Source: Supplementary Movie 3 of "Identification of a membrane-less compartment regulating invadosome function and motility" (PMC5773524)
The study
The authors work with invasive cells that form invadosomes, actin-rich membrane structures that locally degrade the extracellular matrix. They deplete the scaffold proteins liprin-α1, ERC1 or LL5 with siRNA and test what these proteins do in invadosome organization, dynamics and matrix degradation.

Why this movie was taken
It is the control condition for live imaging of invadosomes. The cells are NIH-Src, mouse NIH-3T3 fibroblasts stably transformed with constitutively active Src (Y527F), co-transfected with a control siRNA against luciferase (siLuc) and GFP-LifeAct. GFP-LifeAct labels F-actin and so marks the actin-rich invadosomes; in these cells invadosomes can appear as dots, clusters of dots or rosettes. Single greyscale panel, laser scanning confocal (Leica SP8, 63x objective), one focal plane, cells replated on glass-bottom dishes and cultured for 18 h before imaging. One frame every 3 min for 180 min (61 frames). No clock or scale bar is printed in the frames.

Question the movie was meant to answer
How do individual invadosomes behave over three hours in a control cell, and for how long can each one be followed?

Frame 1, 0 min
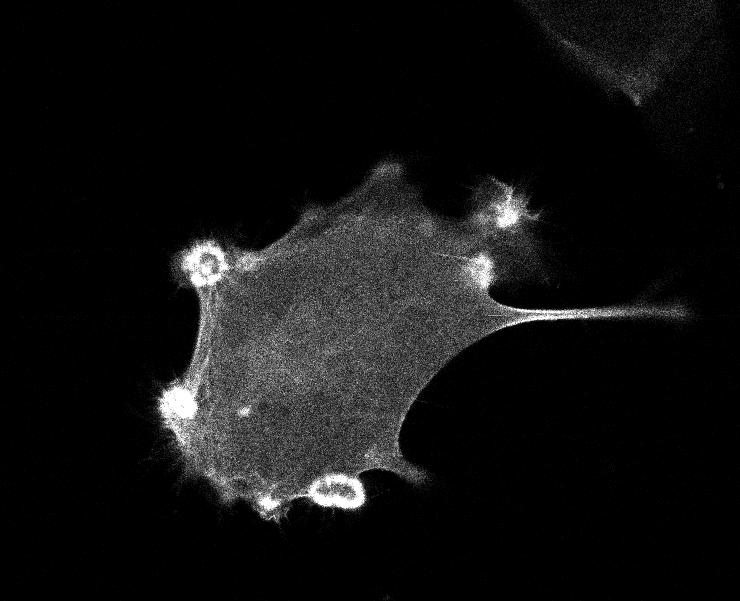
This fibroblast carries Src locked in its active state (Y527F lacks the inhibitory tyrosine), which in such cells drives phosphorylation of scaffolds such as Tks5 and cortactin. N-WASP and Arp2/3 then build branched actin at the ventral membrane, where integrins hold the matrix and MT1-MMP and other proteases digest it. A single core appears as a dot; rosettes are rings of many such units, kept going by continuous actin turnover. Liprin-α1, ERC1 and LL5 are presumed intact here, so this cell sets the baseline for how long each structure lasts and how it changes shape.

The cell already has mature invadosomes at several sites around its margin. LifeAct marks one round rosette with an F-actin-poor centre, an elongated ring on another edge, and a compact mass that could be a dense cluster or a rosette not yet opened. Smaller actin patches, some bristling with fine filopodia-like spikes, may be younger invadosomes or simply protrusive edge. Actin bundles run along the concave edge between the round rosette and the compact mass, suggesting that these corners are adhesive anchors under contractile tension. A long, thin process is probably a retraction tail. Matrix is unlabelled, so degradation cannot be judged.

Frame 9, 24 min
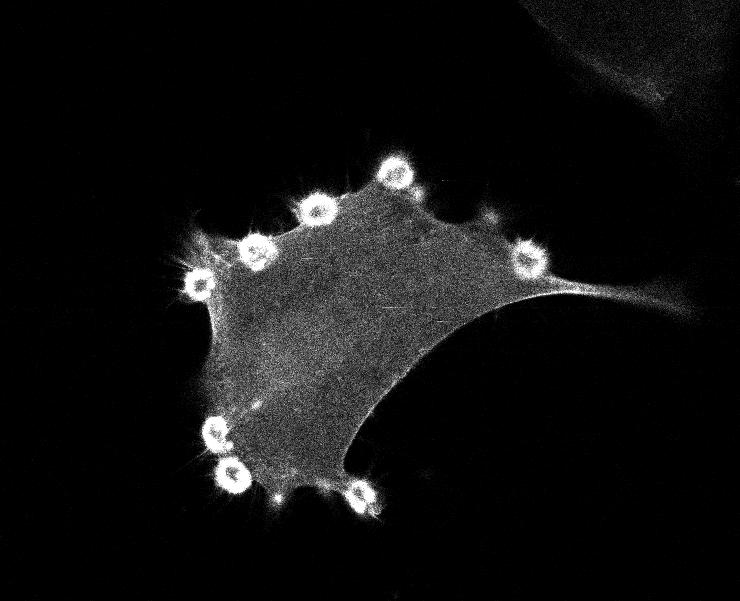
The cell is rebuilding its invadosomes within minutes, so local actin assembly and disassembly are both fast while the population grows from two clear rings to eight around the margin. At the top corner a LifeAct dot at 3 min became an open ring by 9 to 12 min and still persists, consistent with a core recruiting neighbouring units. The upper-left rosette instead widened until 12 min, then broke down by 15 min into loose, spiky actin flanked by smaller structures that became separate rings. The elongated lower ring pinched into two lobes, of which one remained; an elongated chain at the lower left resolved into two rings. Probably Arp2/3 builds units at the outer rim while older inner ones are dismantled, so an overgrown ring splits or collapses.

Beside the tail, one rosette faded as another formed next to it: replacement rather than movement. The compact mass I considered a possible unopened rosette vanished within 3 min.

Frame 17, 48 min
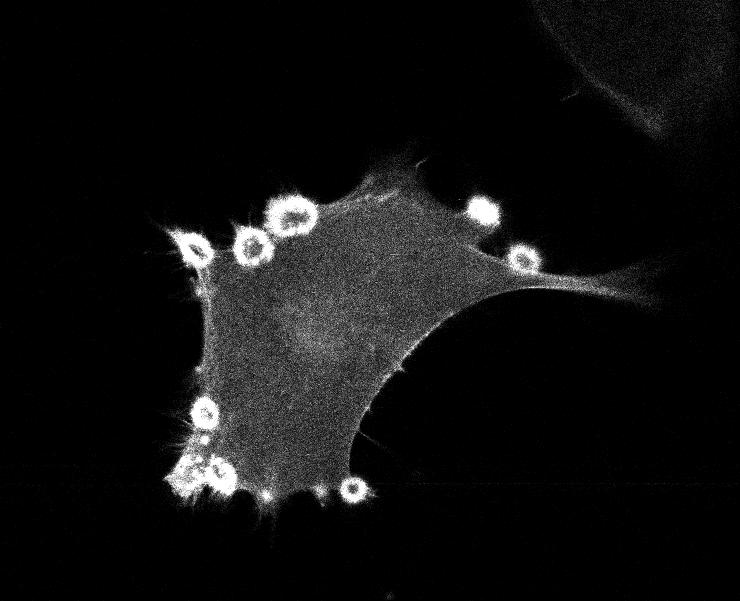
The cell now holds its invadosome number roughly steady while individual structures turn over, so assembly and disassembly are close to balanced. The top-corner rosette deformed at 27 min and had broken up by 33 min, giving way to a faint, spiky protrusion. Along the edge toward the tail, faint actin condensed into a patch at 36 min, opened into a ring by 39 min, widened, then was a filled mass at 48 min. The compact mass in the first frame may therefore have been a closing rosette rather than an unopened one.

Sites outlast structures: the loose actin left by the collapsed upper-left rosette rebuilt a ring as its neighbour shrank, and the tail rosette dwindled to a small spot at 39 min before a ring returned there. Residual adhesions or signalling scaffolds probably favour reassembly. The lower-right corner kept a ring throughout as it tightened, whereas the lower-left rings notched, lobed and partly scattered into dots, consistent with uneven actin renewal around the rim.

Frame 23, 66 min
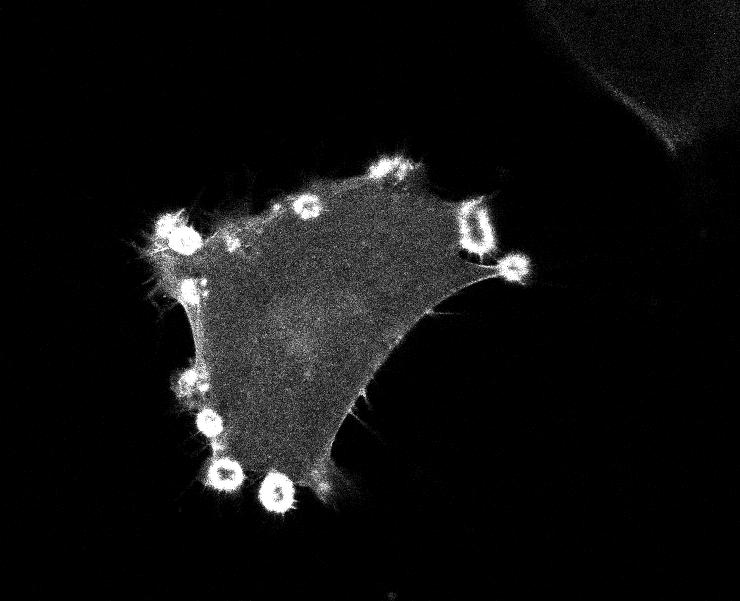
The cell pulls in its tail and keeps cycling its invadosomes between small compact and wide open forms. The tail is present at 51 min and gone by 54 min, a fast release probably driven by actomyosin tension once the distal adhesions let go. The rosette at its base barely moves and now caps the shortened corner, so it may be acting as an anchor.

Along the upper-left edge, one site is wide at 51 min, small at 57, wide at 60 and small again by 63, suggesting repeated outward assembly and collapse, though 3 min sampling could hide replacement. Its neighbour opens widest at 63 min and is scattered puncta by 66, while the corner rosette bursts into a fan and leaves separate dense clusters. The lower-right ring is lost by 54 min as a bottom-edge dot grows into a rosette, and actin condenses again at the top corner.

The filled mass I took as closing reopened at 51 min and then elongated, so a filled state alone does not show a rosette's fate.

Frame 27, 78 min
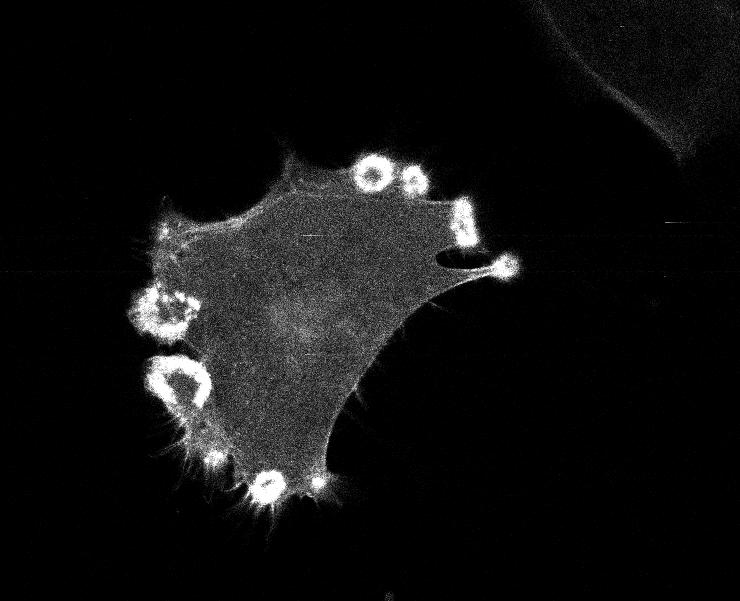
The cell is running neighbouring sites through the same expand-and-collapse cycle out of step, so turnover seems to be set locally. The small upper-left edge ring balloons outward by 69 min, is loose spiky actin by 72 and almost gone by 75. The corner clusters re-form as one ring, fill in and are lost by 78 min. Between these failed sites the edge bows inward, lined by actin bundles, probably contractile cables now pulling against fewer anchors.

Two left-edge sites that were puncta at 66 min build rings and are wide by 78, supporting reuse of residual sites. Below them, two rings give way to one elongated ring at 75 min, by fusion or replacement, which leaves spiky protrusions by 78. Top-corner actin resolves into two rings.

The bottom and right-hand rosettes last throughout, changing shape. The former tail-base rosette holds its neck as the gap beside it widens, strengthening the anchor reading.

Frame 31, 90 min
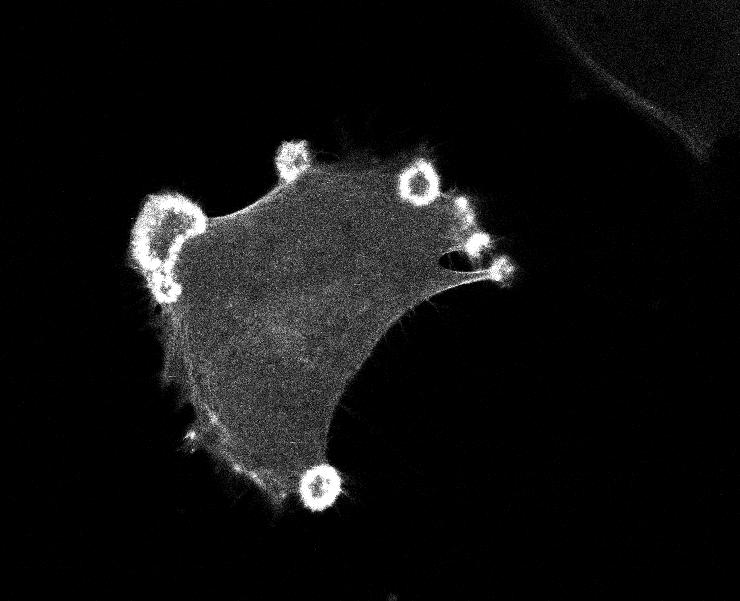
The cell is shifting its invadosomes to new and reused sites, losing mature rings as others assemble nearby. Both wide left-edge rings fail by 81 min in different ways: the upper scatters into spiky actin, while the lower becomes a dense mass just inside the margin, shrinks and is gone by 87. Compaction can therefore precede disassembly as well as reopening. An actin-bundled edge, probably contractile, now spans the gap.

Both upper-edge corners that had failed rebuild, further supporting residual adhesion or scaffold sites. The left corner has a ring by 81 min, then a ring plus a spiky mass at 87, and a large arched rosette with a small lobe at 90, by fusion or rapid outward assembly.

The bottom rosette, traceable from about 54 min, widens until 84, condenses and is lost by 90 as the adjacent dot opens into a ring. At the top, one ring vanishes while its neighbour enlarges; competition for actin regulators is possible but untested. The right-hand ring fragments, but the tail-base anchor holds.

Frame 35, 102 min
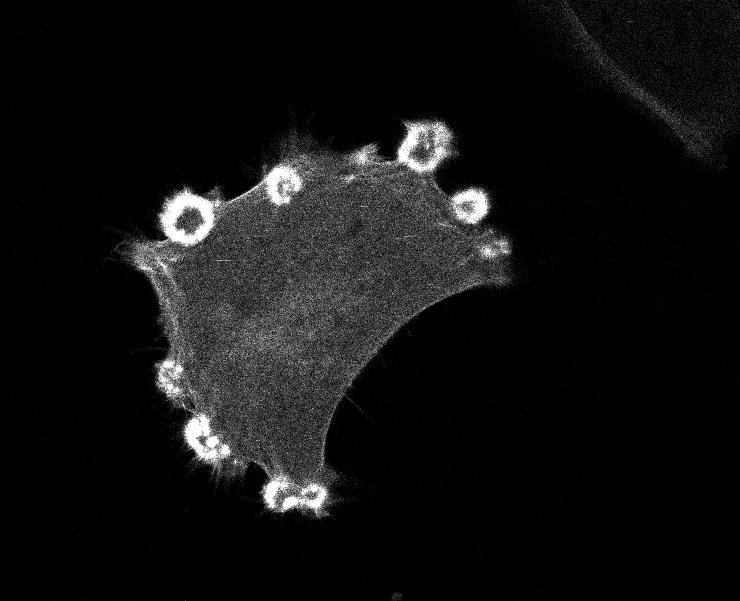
The cell is repopulating its bare lower-left edge while most established sites keep cycling. Faint, spiky actin there condenses into spots by 96 min; one is a cluster by 99, and by 102 two separate invadosomes have formed, again favouring locally primed assembly.

The large arched rosette narrows into a chain by 93 min, becomes a two-lobed ring at 96, contracts to a compact rosette at 99 and reopens round at 102. Its actin has shifted inward along the upper edge, leaving bundles and a spiky tip at the old corner, probably through assembly on one side and loss on the other. The next site is wide at 93, small at 96, wide at 99 and small at 102, so it can open and shrink within one 3 min interval; alternation at the sampling limit does not establish a rhythm.

The bottom ring collapses by 96 and returns as two joined rings; the upper right-hand fragment condenses and reopens. The tail-base rosette shrinks to a spot by 99 min and disperses by 102, as the cell fills the gap beside it. A separate cluster assembles across that former gap, less than one ring's width away. The vacated corner barely retracts, so the rosette may not be the sole anchor I inferred.

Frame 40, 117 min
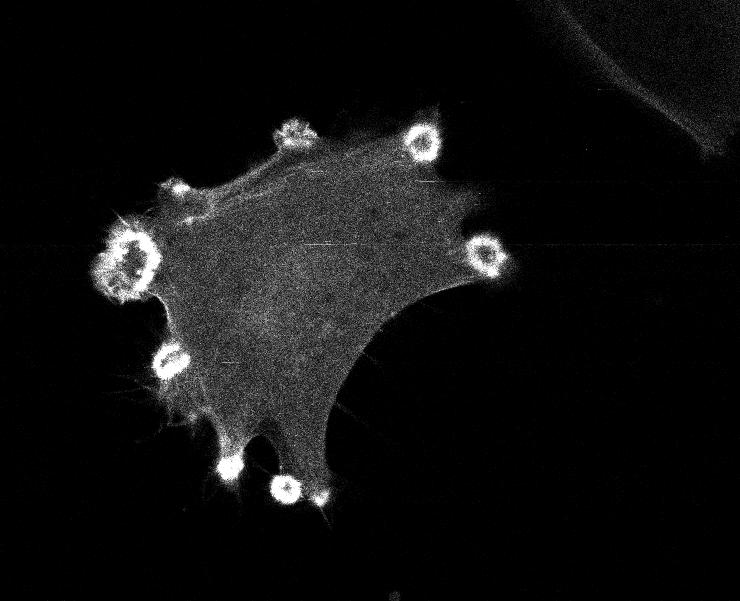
The cell moves its most active invadosome back to the left corner. The round upper-left rosette disintegrates into spiky actin by 105 min, and by 108 the old corner has built a cluster. This opens wide at 111, is a compact ring at 114 and a large double-walled rosette at 117, suggesting a residual scaffold restarted the expand-and-collapse cycle. Actin bundles line the vacated edge, where a small spot reappears by 114.

Along the upper edge, one ring widens at 111 and is gone by 114. A neighbour assembles from a faint patch, reaches its widest at 114 and vanishes within 3 min, while a spiky protrusion between them condenses into a cluster. Disassembly can thus directly follow maximal width.

The cluster beside the tail-base corner becomes a ring by 105. It is a successor to the dispersed rosette rather than its return: the corner itself stays rosette-free until the ring enlarges toward it at 114 to 117. The ring above is lost by 114. Between the bottom ring, compact from 105 onward, and the lower-left site, now a dense spot, the edge arches inward, consistent with contraction between adhesive points.

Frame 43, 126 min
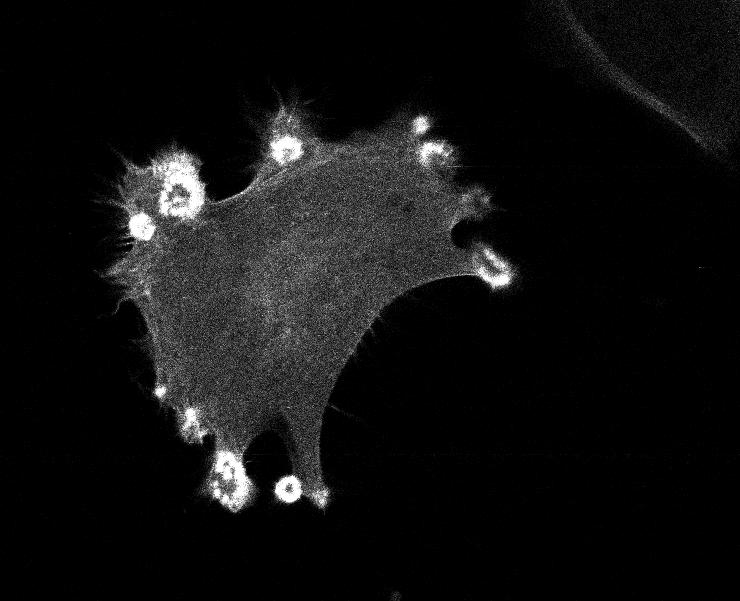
The cell hands its left-corner activity back to the upper-left edge. The large corner rosette falls apart within 3 min, leaving filopodia-like spikes, while the small spot along the edge becomes a wide arch by 120 min, though the arch may also have taken over part of the corner structure. By 123 min its outer rim is thick and continuous but its cell-facing side is broken into puncta, supporting assembly outward and loss inward. By 126 it has split into a rosette and a dense cluster.

The next upper-edge cluster opens similarly, but its compact 126 min remnant lies on the cell side, with loose actin outside. The advancing rim can therefore fail too, or a new ring form behind it. The lower left-edge ring widens at 120 and is gone by 123, while the lower-left dense spot opens and becomes multi-chambered. The top ring breaks into two.

Two rosettes persist in different ways. The bottom ring has stayed compact for 21 min. The ring beside the tail-base corner instead stretches toward the corner, growing by about a fifth in length between 117 and 120 min, and survives as an elongated ring. Persistence therefore does not require a fixed shape.

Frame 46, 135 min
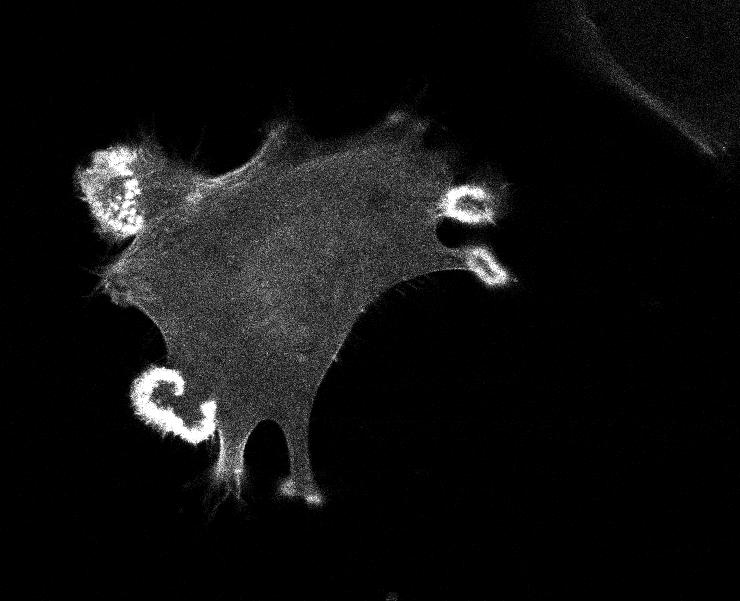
The cell is concentrating its invadosome actin into fewer, larger structures by joining neighbouring sites. In the upper left, the rosette and dense cluster both open by 129 min, touch, and form one wide arch by 132. By 135 the arch's inner limb is lost from the upper edge, leaving actin bundles, while its outer half remains as a large rosette with puncta on its cell-facing side, again consistent with uneven renewal. Lower-left actin forms an arch at 129, two compact rings at 132 and a thick C, open toward the cell, at 135, probably through the rims merging as they expand, though replacement remains possible.

The multi-chambered rosette contracts to a ring, widens and leaves only spikes by 135. The upper-edge cluster is gone by 129, and the top ring widens, fragments and disappears. The bottom ring, compact since 105, condenses at 132 and fades, giving it about 27 min. The right-hand ring rebuilds. The tail-base rosette frays at 129, with a dense mass at the corner tip and a looser part behind it, then is one elongated ring again by 135. The left corner, spiky since its rosette fell apart by 120 min, stays put without one, so other adhesions probably hold it.

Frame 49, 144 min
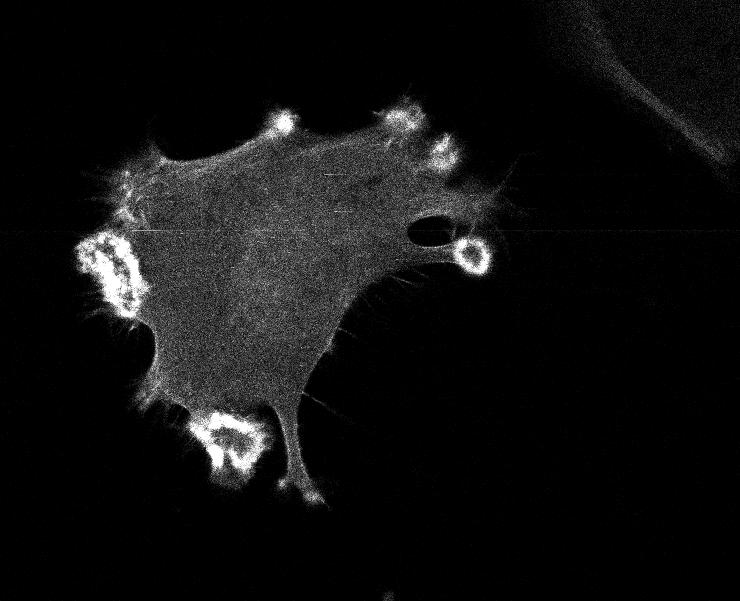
The cell moves its left-side invadosome activity from failing sites into neighbouring primed ones. The upper-left rosette is reduced to spiky actin by 138 min, just as the left corner, which lost its own rosette at 117 to 120 min, builds a C with loose puncta on its cell-facing side. The C forms within one rosette's width of the lost structure. It closes into an elongated ring by 141 and is lobed and uneven by 144, supporting reuse of an adhesive site after about 18 min, although lateral spread from the failing upper-left rosette is possible.

The lower-left C breaks up by 138: one end becomes a spiky cluster that fades, the other a compact ring. That ring widens along the bottom edge into the spiky foot beside it, probably by assembly on its leading side.

The right-hand ring is compact at 138, bursts at 141 and leaves only spikes by 144, while spots condense at three upper-edge sites. The tail-base ring shortens from its stretched form into a rounder single ring by 144. Actin at this site has been continuous since 102 to 105 min, but because the ring stretched and frayed on the way, it is uncertain whether one rosette lasted all that time.

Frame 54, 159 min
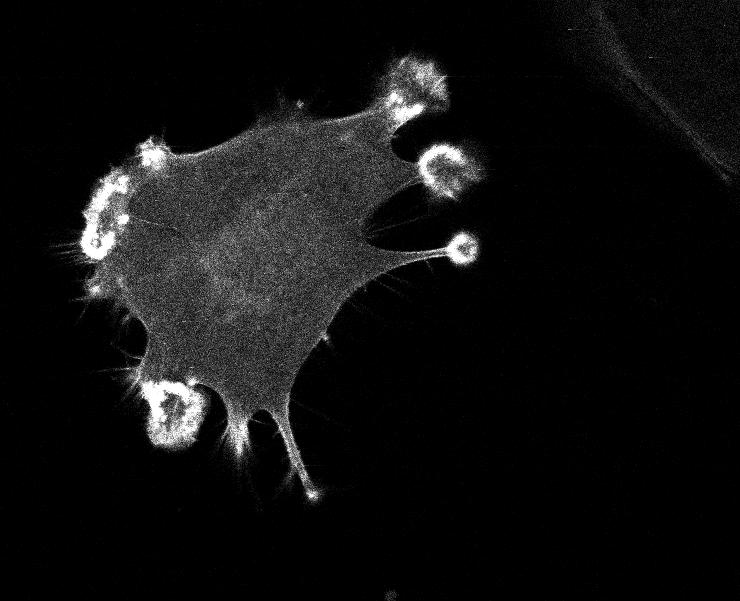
The cell renews almost all its invadosomes while the tail-base ring persists. The rosette at the left corner, elongated and notched at 144 min, splits by 147; in other Src-transformed 3T3 cells, concave rosettes divide by fission, which probably depends on myosin II (PMC5765046). Here one part is lost, leaving actin bundles, while a compact ring remains and has given way by 159 to an elongated rosette further up the edge, by spreading or fusion with the puncta there. The bottom rosette collapses to a compact mass within 3 min, reopens at 150, fragments and leaves a spiky foot by 156. Beside it, the rosette-free lower-left corner gathers puncta into a ring that widens by 159, again favouring primed adhesive sites.

All three upper-edge spots become rings by 147; the first is gone by 153. The top one is wide at 147 and tight at 150, while its neighbour bursts outward at 150 and is a closed ring again by 153. Both are wide or fraying at 159. The top one retains a dense remnant on its cell-facing side, so inner actin is not always lost first.

The tail-base ring, now one small ring, creeps inward by less than half its diameter as the bridge above it breaks and its neck lengthens and thins. This restores support for an anchoring role, probably through integrin adhesion resisting contraction, though the anchor slips.

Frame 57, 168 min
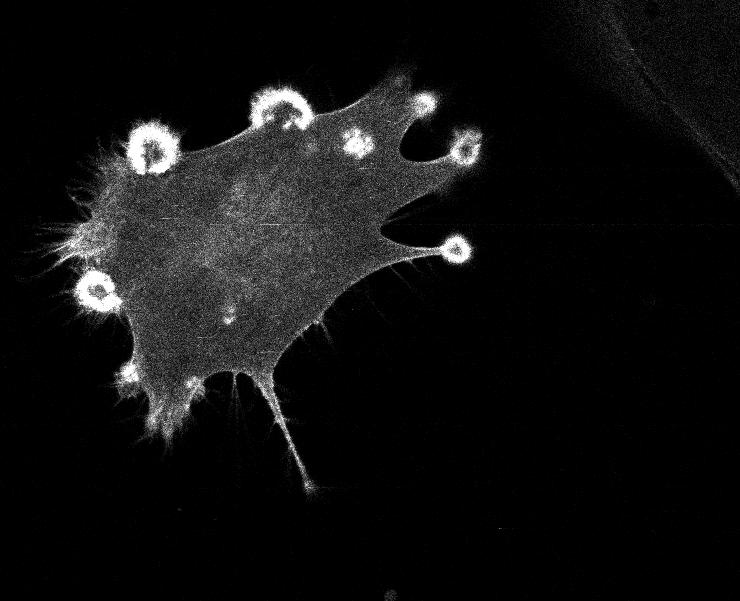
The cell is renewing its left and upper invadosomes again while also building some inside its margin. A spiky mass at the upper-left corner becomes a wide arch by 162 min, leaves a compact ring by 165 and reopens by 168. The compact ring from the lower end of the elongated rosette widens at 165, then leaves only filopodia-like spikes 3 min later; meanwhile the spot below it loosens and tightens into a ring, showing neighbouring sites out of step.

Beneath the upper edge, faint puncta form an open ring by 165 and collapse to a cluster by 168, so a free edge is not needed for this cycle. Just outside, a small cluster grows into an arch whose cell-facing side is broken into puncta, as expected from outward renewal.

The wide lower-left ring collapses by 162, and the bottom foot withdraws, leaving fine retraction fibres. On the right, two processes are capped differently. The tail-base ring stays small and creeps only slightly inward, whereas the rosette on the process above it becomes a dense mass by 162, a small spot by 165 and a ring again by 168, yet that process also stays extended. A capping rosette therefore need not keep its form for a neck to hold.

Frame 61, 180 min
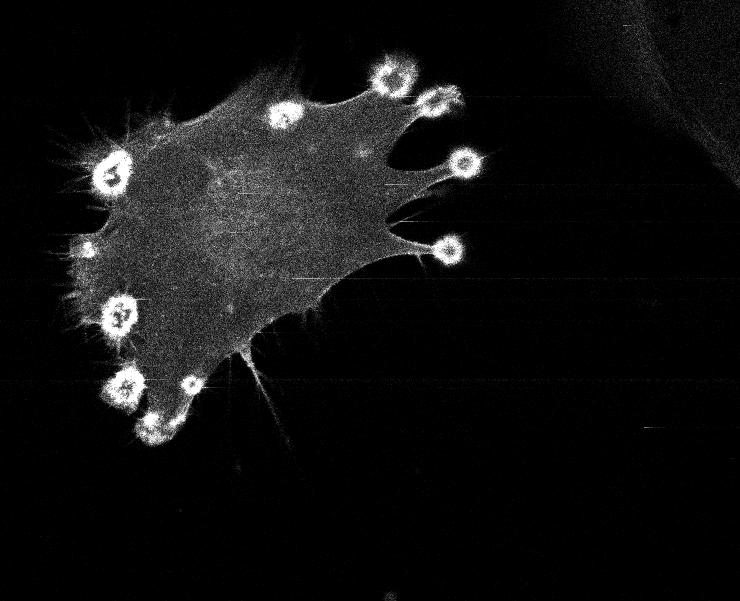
The cell ends the movie still renewing most of its invadosomes, with three left and upper sites losing their outer rims. By 171 min the upper-left ring is wide with a loose outer part and a dense cell-facing remnant, and the upper-edge arch splits into outer spikes and an inner ring. The mid-left ring does the same by 174. The two latter inner rings persist and are compact by 180, while the upper-left one scatters and a ring forms from puncta beside it by 177. In v-Src fibroblasts, rosettes expand by assembling at the outer rim and losing older inner units (PMC3857171). Here that rule fits expansion but not collapse: an overextended rim can fail first, leaving a core that probably reseeds the next ring.

The interior cluster is lost by 171, whereas rings build at the top and lower-left corners. The bottom process, which carries no rosette, thins and withdraws, probably as its adhesions release. The tail-base neck, capped by its small ring, largely holds, consistent with anchoring. As a rounded single ring this structure spans about 39 min (141 to 180), a minimum because recording stops. Its actin can be traced back to 105 min only through a stretched and frayed stage.

